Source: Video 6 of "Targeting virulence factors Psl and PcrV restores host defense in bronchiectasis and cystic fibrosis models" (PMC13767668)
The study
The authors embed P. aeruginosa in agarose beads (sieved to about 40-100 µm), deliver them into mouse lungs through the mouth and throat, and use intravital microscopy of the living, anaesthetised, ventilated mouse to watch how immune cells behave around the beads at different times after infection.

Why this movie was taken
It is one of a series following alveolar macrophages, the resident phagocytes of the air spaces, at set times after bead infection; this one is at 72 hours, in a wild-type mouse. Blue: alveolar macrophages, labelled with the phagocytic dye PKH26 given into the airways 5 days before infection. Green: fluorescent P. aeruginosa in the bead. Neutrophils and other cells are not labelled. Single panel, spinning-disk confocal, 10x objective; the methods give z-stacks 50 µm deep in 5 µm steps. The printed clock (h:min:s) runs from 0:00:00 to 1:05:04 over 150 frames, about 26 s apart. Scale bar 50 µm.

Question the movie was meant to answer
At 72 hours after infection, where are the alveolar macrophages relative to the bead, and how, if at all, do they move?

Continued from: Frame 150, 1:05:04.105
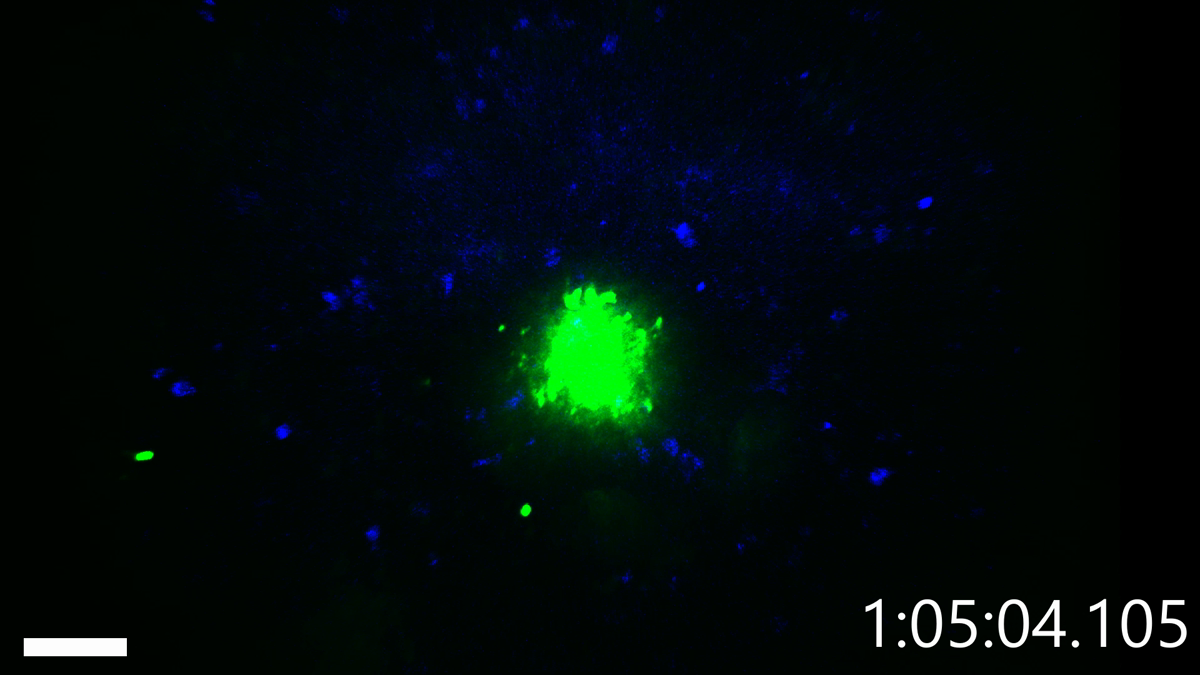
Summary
Alveolar macrophages are the air spaces' resident phagocytes, but the agarose gives *P. aeruginosa* a refuge too large for one cell to engulf. At 72 hours, PKH26-labelled macrophages lie scattered, singly and in clumps, around a bacterial mass about 60-70 µm across (0:00). A few overlap its edge, suggesting contact, but they form no closed shell.

From 0:00 to 0:48, the cells I could follow kept their neighbours while the lung drifted and deformed, carrying the bead roughly 15 µm over the whole movie. One compact macrophage shifted a few micrometres from a larger neighbour and back between 0:07 and 0:23, with no net travel. By 1:05 many cells, including the elongated group, had faded in place. PKH26 fell to about a third in cells and haze alike, so bleaching is the main cause, although death of some cells is not excluded.

The bacterial mass persisted, but its saturated signal hides modest killing or growth. A new bacterial body appeared about 200 µm away at about 1:01.

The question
The movie answers the question partly. Labelled alveolar macrophages are dispersed around the bead, with a few apparently touching it, and are mostly sessile: none visibly travels to it or leaves it. At the 0.5-1 µm per minute reported for crawling alveolar macrophages (PMC12594175), 65 minutes would allow 30-65 µm of path. The frames at 0:00, 0:09, 0:31 and 0:48 show this best, because the same cells keep their arrangement as the tissue shifts. The 1:05 frame agrees for the remaining bright cells, but faded cells cannot be followed.

The study's companion recordings sharpen the contrast: some macrophages travel tens of micrometres at 6 hours, macrophages crowd onto the bead at 24 hours, and neutrophils form a thick cuff around a bead at 72 hours. Such neutrophils may surround this bead too, unlabelled. These are separate recordings of different beads, so they do not show that macrophages left this one.

Contact is unproven because overlap may be in depth. One time point cannot show whether macrophages gathered or dispersed earlier, or whether infection caused their immobility.

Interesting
1. *A distant bacterial body appears (1:01).* This roughly 9 µm body, free of PKH26, comes into view within about a minute, as a nearby PKH26 fragment brightens. A local depth shift, a cluster in airway fluid or bacteria inside a neutrophil could explain it. I am confident it appears, but not of its origin. Neutrophil labelling with faster, deeper stacks would test this.

2. *Bacterial bodies persist outside the main mass.* One, about 7 µm long, stays bright and 78-81 µm from the bead's centre from 0:00 to 1:05, so it may be a microcolony or bacteria held in a stationary phagocyte. I am confident it persists, but not where the bacteria sit. Membrane labelling, a viability reporter and electron microscopy could distinguish these. The mass's slightly trimmed margin at 1:05 is probably fluorescence fading; unsaturated imaging would help.

3. *The little motion seen is local and goes nowhere.* Besides the compact macrophage, a PKH26 speck about 6 µm across wanders beside it by up to about 10 µm (0:00-0:09). It could be a small motile cell or cell parts passing through focus. My confidence is low in a deforming lung. Drift-corrected 3D tracking with sterile-bead controls would test it, and integrin blockade could ask whether adhesion holds the rest.

